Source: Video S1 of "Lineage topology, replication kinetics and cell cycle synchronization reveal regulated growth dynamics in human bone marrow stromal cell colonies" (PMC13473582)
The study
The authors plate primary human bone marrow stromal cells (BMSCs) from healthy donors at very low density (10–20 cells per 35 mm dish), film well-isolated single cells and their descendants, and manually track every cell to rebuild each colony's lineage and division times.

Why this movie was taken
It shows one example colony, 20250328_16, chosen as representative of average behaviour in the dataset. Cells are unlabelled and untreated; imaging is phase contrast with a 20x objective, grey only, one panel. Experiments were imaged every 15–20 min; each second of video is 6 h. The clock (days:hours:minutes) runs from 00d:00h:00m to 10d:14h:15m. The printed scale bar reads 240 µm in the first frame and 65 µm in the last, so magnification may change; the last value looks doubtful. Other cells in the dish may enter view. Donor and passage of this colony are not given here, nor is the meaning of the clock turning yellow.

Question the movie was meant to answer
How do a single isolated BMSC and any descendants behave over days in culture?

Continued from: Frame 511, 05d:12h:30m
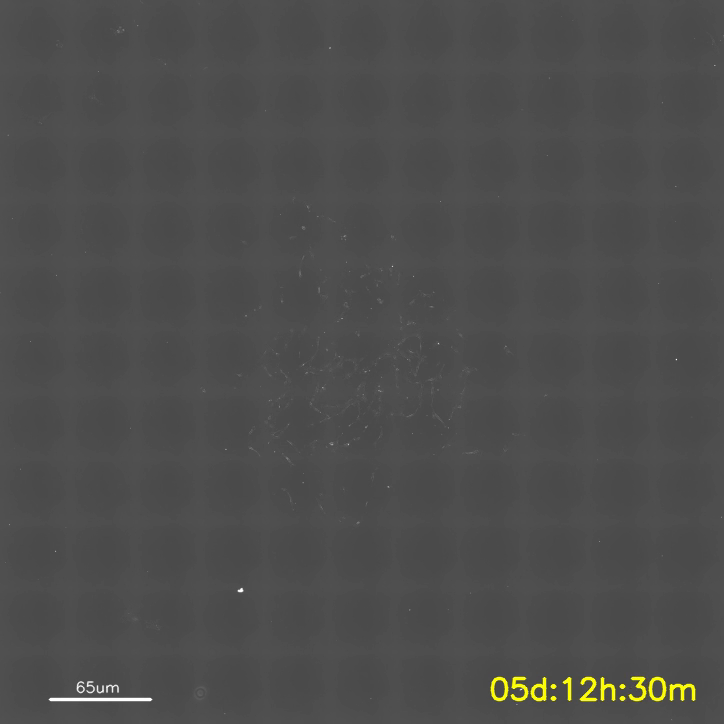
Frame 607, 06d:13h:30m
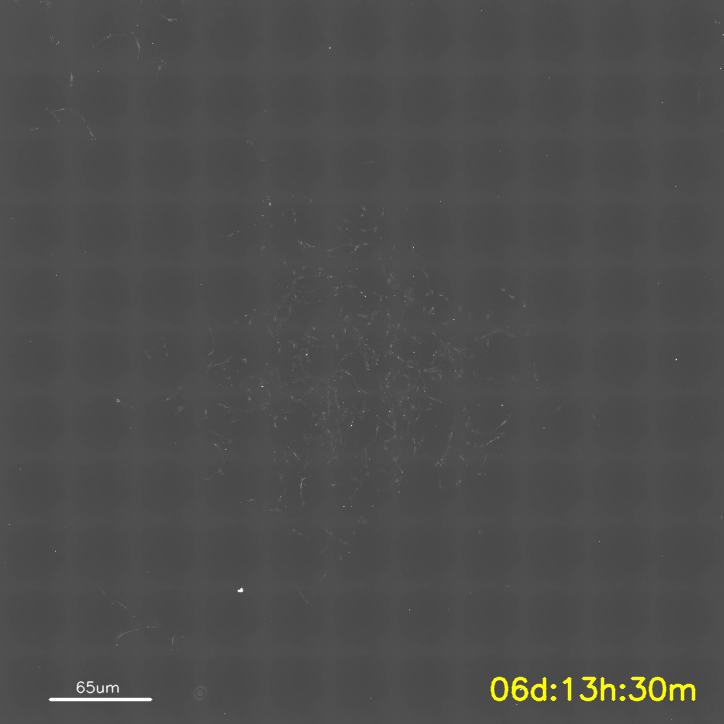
The colony keeps proliferating and now spreads faster at its edge, widening about 1.3-fold sideways and somewhat less vertically over 25 h at unchanged magnification. Spindles crawl past every former margin, while new daughters fill the interior and obscure many of the earlier loops and bare patches. I count very roughly 250 profiles, consistent with about one more doubling, though overlaps are heavy. Since cell number probably rises faster than area, the centre becomes denser despite dispersal.

About five cells are strongly refractile at 5d 16h 30m, some two-lobed, from the interior to the right margin. That is roughly 18 h after the 4d 22h 45m wave, but five in well over a hundred is also what unsynchronised cycling predicts. Later, usually one to five stand out at a time and briefly as many as eight, including two doublets at 6d 09h 15m, with no clear rhythm. A doubling in about 25 h is slower than the 12–16 h between the early rounds, so cycles have probably lengthened or some cells have stopped dividing. Interior doublets still argue against full contact inhibition.

Separate neighbouring groups beyond the upper-left and lower-left margins also gain elongated cells, probably by division and inward crawling, and could eventually confuse lineage.

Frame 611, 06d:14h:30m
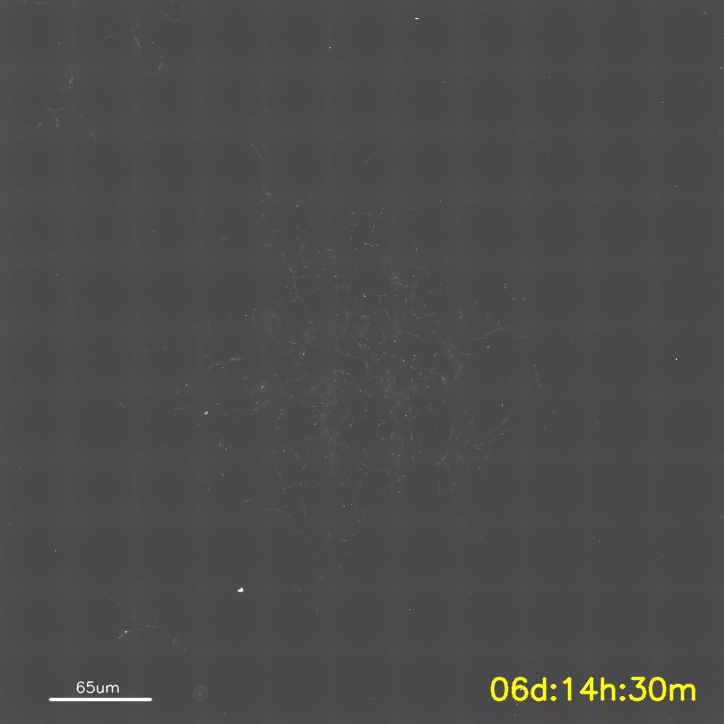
Divisions continue at the colony's edge, while the colony as a whole hardly changes in this hour. At 14h many cells look slightly shorter and more compact, and the field dims briefly. Average cell length does not recover by 14h 30m, and the change is little larger than the fluctuation between other half hours. A short rise in RhoA-driven contraction after a disturbance such as feeding is possible, but the movie does not show a clear draw-in and re-extension.

An isolated cell beyond the left margin is compact at 13h 30m, brightest and possibly two-lobed at 14h, then flat by 14h 30m, a probable mitosis. Another left-margin cell rounds more gradually and is refractile by 14h 30m. Such short rounding means that coarse sampling misses many mitoses, so the scarcity of rounded cells is weak evidence for slower cycling.

In the upper-left neighbour group, an arc of joined cells parts in the middle, probably a contact released under tension. In the lower-left group one cell becomes refractile, possibly entering mitosis. The colony's overall span hardly changes.

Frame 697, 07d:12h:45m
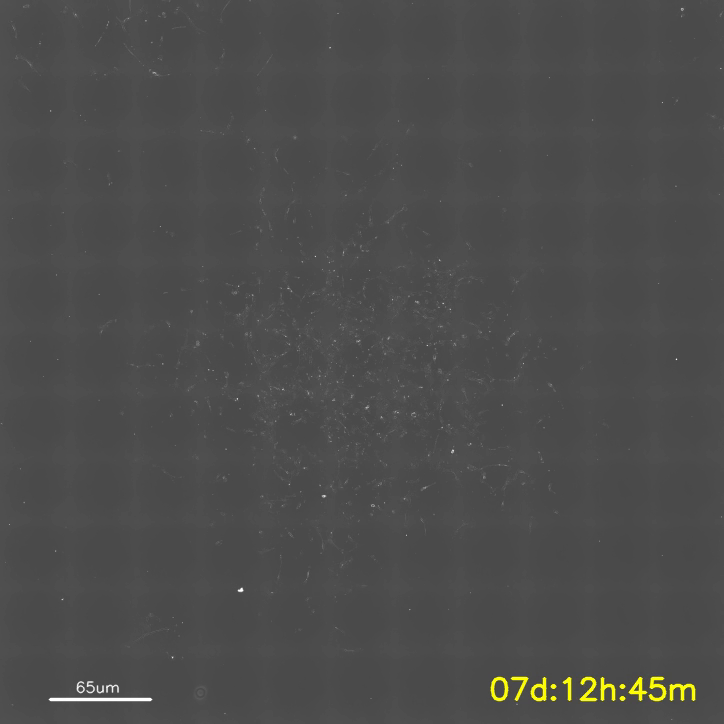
The colony keeps dividing as it fills in, and its interior shows no sign yet of contact-inhibited arrest. Compact, refractile cells appear at each time checked, in changing places: three near the right margin at 6d 18h are flat by 22h 15m, then others round up centrally and toward the upper right from 7d 01h 30m to 09h 15m. By 12h 45m more stand in the centre and lower half. These are probably unsynchronised mitoses, though some small bright bodies could be retracted or dying cells. Their frequency further weakens my suggestion that cycles were lengthening.

Cell profiles plausibly approach twice their earlier number, but overlap makes counting unreliable. The colony's span grows only about 10–20%, so its density rises. Interior cells look shorter and the long arcs are harder to trace, probably because crowding limits spreading, while marginal spindles still crawl outward.

The upper-left neighbour group also gains spindles, some reaching toward this colony. That narrows the gap and raises the risk of mixing lineages.

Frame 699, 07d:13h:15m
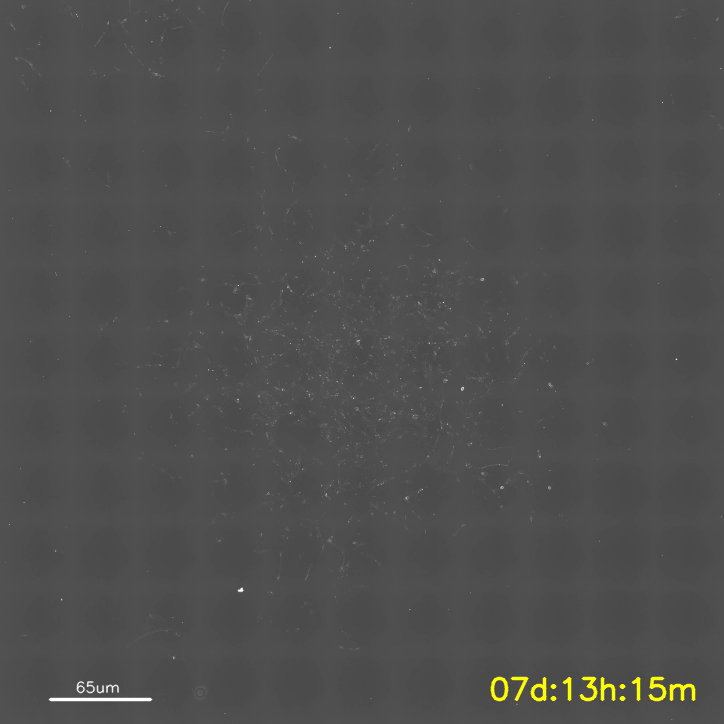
The colony's mitoses turn over within this half hour. The doublet-like refractile cell in its lower right has given way to a faint, elongated profile, and the brightest rounded cells near the lower edge have also dimmed or flattened. Other cells take their turn: one is now bright and round right of centre, another near the upper-right margin, and two at the lower right. One of these last two rounded in place from a short spindle, as expected when CDK1 weakens adhesions and raises cortical tension faster than the cell can crawl. These are probable entries into mitosis, but no daughters are visible yet.

Several other marginal cells also look shorter, including a spread cell beyond the right edge that has become compact. Cell length across the colony does not drop beyond its usual fluctuation, so these are probably individual cells rounding or retracting, with no sign of a shared contraction. The colony's overall span is unchanged.

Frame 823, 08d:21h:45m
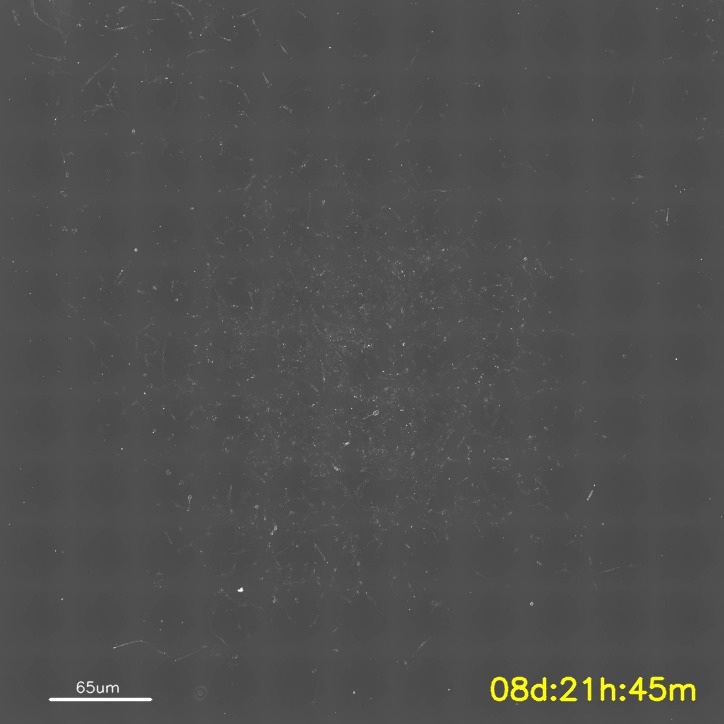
The colony keeps growing and dispersing, but its proliferation may now be slowing per cell. Over 32 h its interior becomes a finer, denser mesh of small, low-contrast profiles, while spindles crawl into the formerly sparse left and lower margins. Crowding probably limits spreading inside, whereas cells at the edge can still elongate fully.

Refractile cells keep changing places: a two-lobed doublet in the lower interior at 7d 19h is gone by 8d 00h 15m, and others appear at 10h 45m, 16h and 21h 45m, so some interior cells probably still divide. Yet only a handful stand out at a time among probably several hundred cells, below the roughly 5% I estimated for 20 h cycles. Lengthening G1 through contact or depleted mitogens could explain this, but smaller, crowded mitoses are easily missed, so my "no sign" of slowing was too firm. One interior cell at 21h 45m is ring-like with a tail, possibly retracting or dying.

The upper-left neighbours multiply and extend toward this colony, so its boundary there is no longer clear and lineages could mix.

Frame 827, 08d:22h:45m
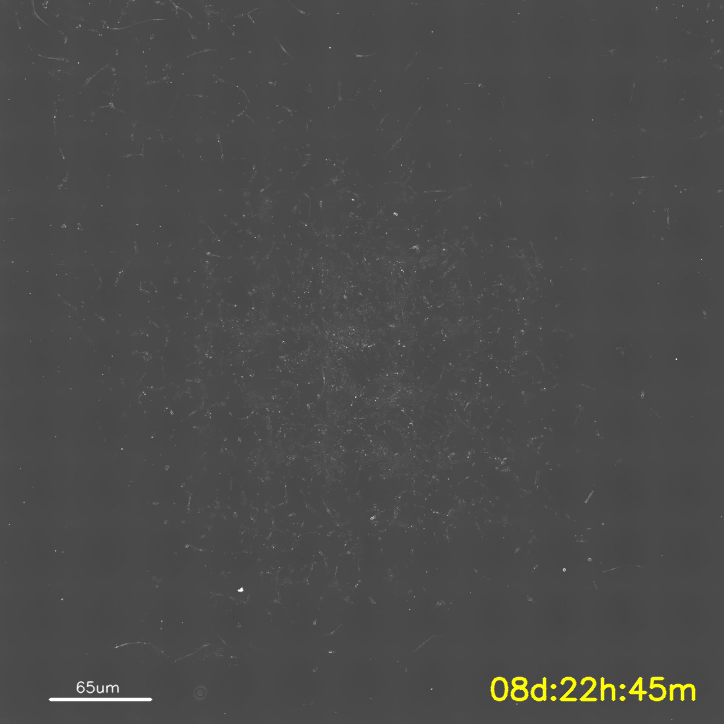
Cells keep passing quickly through mitosis both inside the colony and beyond its edge, so proliferation continues, although the colony's span barely changes in this hour. The ring-like, tailed interior cell I called possibly retracting or dying becomes a brighter, two-lobed body by 22h 15m and no longer stands out by 22h 45m. Cytokinesis and respreading now look likelier, with the tail probably a retraction fibre still anchored to the dish, though its daughters are unresolved and detachment remains possible. Two compact cells just below it fade within 30 min, while others become refractile near the upper interior and lower margin. If rounding is this brief, fewer than my assumed 5% of cells should be round at once, so the case for slowing weakens.

The sparse field beyond the lower-right margin shows the same cycle clearly. A round, refractile cell stands where a thin spindle lay before, stays in place through 22h 15m, and by 22h 45m has given way to flat cell material at the same spot. Two other cells some distance away, spread at 22h 15m, have meanwhile rounded up where they lay. These are mitoses in place, probably of scattered migrants or neighbours, with one cell respreading as others round.

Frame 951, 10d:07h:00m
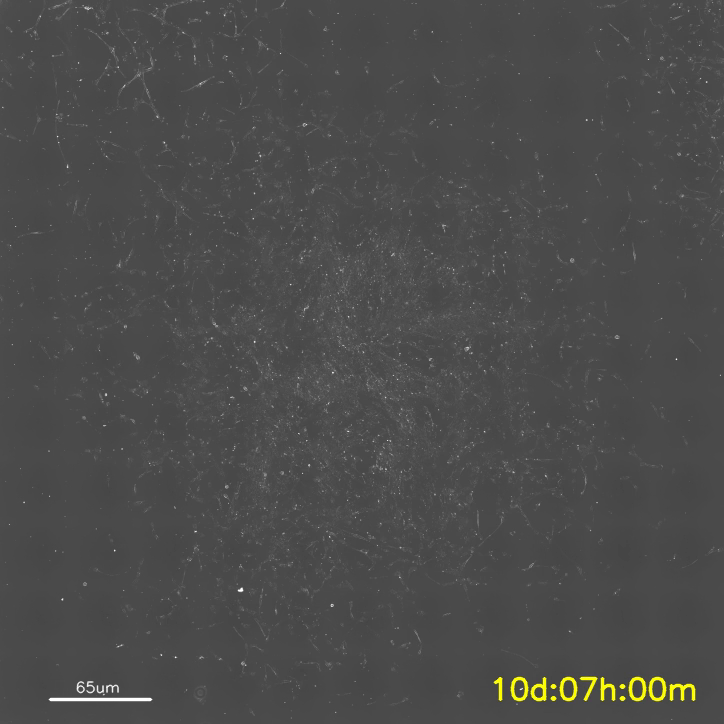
The colony becomes crowded enough for its interior cells to start organising collectively. By 10d 07h the centre is a denser mesh in which fine, nearly parallel profiles form short streams, some fanning out from a central point. Fibroblast-like cells in other dense cultures align this way as neighbours steer one another's elongation and crawling, sometimes helped by shared matrix. My view that crowding simply shortens interior cells therefore looks incomplete: many may be long, thin and low in contrast.

The margin also advances on all sides, widening the colony roughly 1.2–1.3-fold over 32 h, so growth and dispersal continue. Small refractile bodies keep changing places inside, probably including mitoses, but I cannot measure division rate. Larger ring-like cells stand out in different interior places at 9d 20h and 10d 01h 15m, and several lie near the margin by 10d 07h. These may be mitotic, or dying and loosely attached.

The upper-left neighbours now mingle with the colony's edge, and an upper-right group has thickened, so lineages there can no longer be separated by position.

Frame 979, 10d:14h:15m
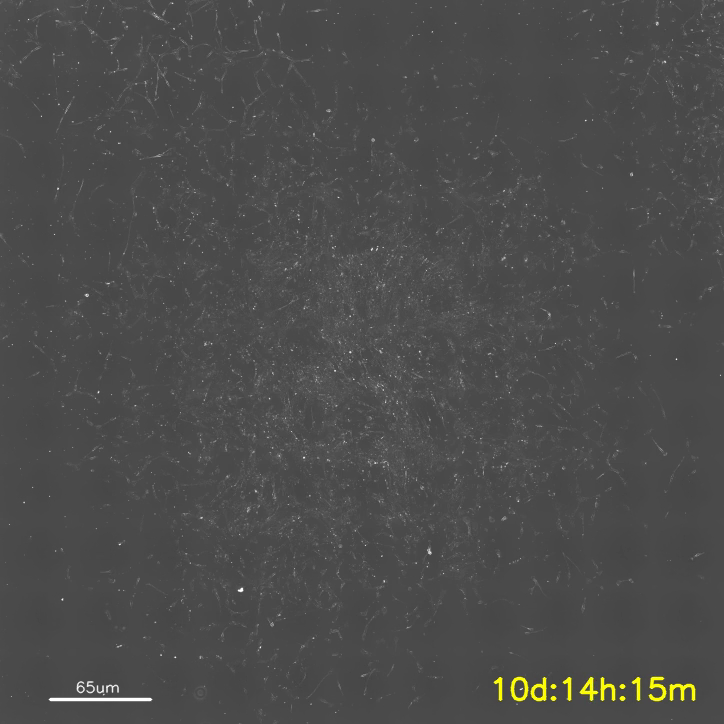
The colony ends the movie still turning over rounded cells in a crowded, only locally ordered interior, with no visible sign that it has stopped growing. Fine profiles stay aligned in short streams in the upper interior and toward the lower left, but the fan from one central point is less distinct. Alignment therefore seems local and changeable, as if cells keep crawling past one another rather than locking into one array.

A cell near the upper right shows a whole probable mitosis: at 10h 45m it is bright with a tail still attached, it is round from 11h 15m to 12h 15m, two-lobed at 12h 45m, and no longer stands out at 13h 15m. Other bright interior bodies come and go, and most have left their place within half an hour to an hour. Such brief, anchored rounding, ending in two lobes, favours mitosis over the death I kept open. In another study BMSCs also went on dividing at the centre of colonies after ten days [PMC6447157].

The margin advances little, while spindles from the upper-left group reach further inward. This founder probably yielded more than a thousand descendants, around ten or eleven doublings, although mixing and overlap prevent a reliable count.

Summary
An isolated human BMSC gives rise to a colony by repeated rounds of rounding, division, respreading and crawling. Integrin adhesion and actomyosin probably drive the movement, and serum mitogens the cycling. The compact founder at 0 h was probably already in mitosis: it respread at once and parted into two migrating cells by 7 h with no other rounding. Those two divided at 1d 01h 45m and 1d 04h 15m, a first cycle of 26–28 h. The next rounds came much faster, at 1d 16h–21h, 2d 06h–11h and 2d 18h–3d 01h, about 12–16 h apart. I count roughly 11 bodies at 2d 12h, 25–30 at 3d 15h, 50 at 4d 12h, 85 at 5d 01h, 115 at 5d 12h and 250 at 6d 13h, about one doubling per 21–22 h overall. Bursts of division loosened from day 4 while daughters crawled outward and filled gaps.

From about 7d the interior grew denser than the margin, and by 10d 07h its cells formed aligned streams. With the first scale label as reference, the final colony spans about 4–5 mm and probably holds more than a thousand cells. Late slowing is possible, but overlap hides both cells and mitoses, so the movie cannot prove it.

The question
Largely answered for the first generations, partly afterwards. The movie clearly shows that what appears to be one founder (0d 00h) gives a large, dispersed, still-growing colony: four cells by 1d 04h 45m, probably eight by 1d 21h 30m, central arcs and dividing marginal cells at 4d 12h, a denser interior at 7d 12h 45m, and a crowded, locally aligned one at 10d 14h. Descendants alternate between crawling as spindles and rounding for about an hour or less to divide, with no widespread arrest or death visible. In another study BMSCs also kept dividing in the centre of crowded ten-day colonies [PMC6447157].

Individual division times are readable only for the first few rounds, so later variation within the lineage and late slowing remain open. Neighbouring groups mix at the edge by the end, and a touching pair at the start is unlikely but not excluded.

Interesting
1. The first cycle takes 26–28 h, then several take only 12–16 h, against a reported mean of 20 h for dividing BMSCs [PMC6447157]. Cousins divide within about 6 h of each other until day 3, then drift apart. Cells may leave a plating-induced delay and inherit a short G1 whose timing blurs with each generation. Fairly confident for the first rounds, where doublets are visible. Test: FUCCI reporters with lineage tracking, comparing sister and cousin cycle lengths.

2. Migrating cells tear off adhered pieces of tail (15h 45m, 20h 30m, and again by 2d 09h), and the first two later move off with relatives that touch them (near 1d 02h and 1d 07h). Shed pieces may hand membrane or cytoplasm from one cell to another. Shedding and carrying are clear; uptake and any signalling are guesses. Test: label one founder's membrane, mix it with unlabelled cells, and ask whether remnants end up inside neighbours; inhibit calpain or myosin II.

3. Dense interior cells form local streams (10d 07h to 14h) while marginal spindles stay scattered. Crowding may set up a core–edge difference in alignment, cycling or differentiation. Alignment is moderately certain, its consequences speculative. Test: map orientation against local density, pulse with EdU, stain for fibronectin and lineage markers by position, and perturb matrix assembly.

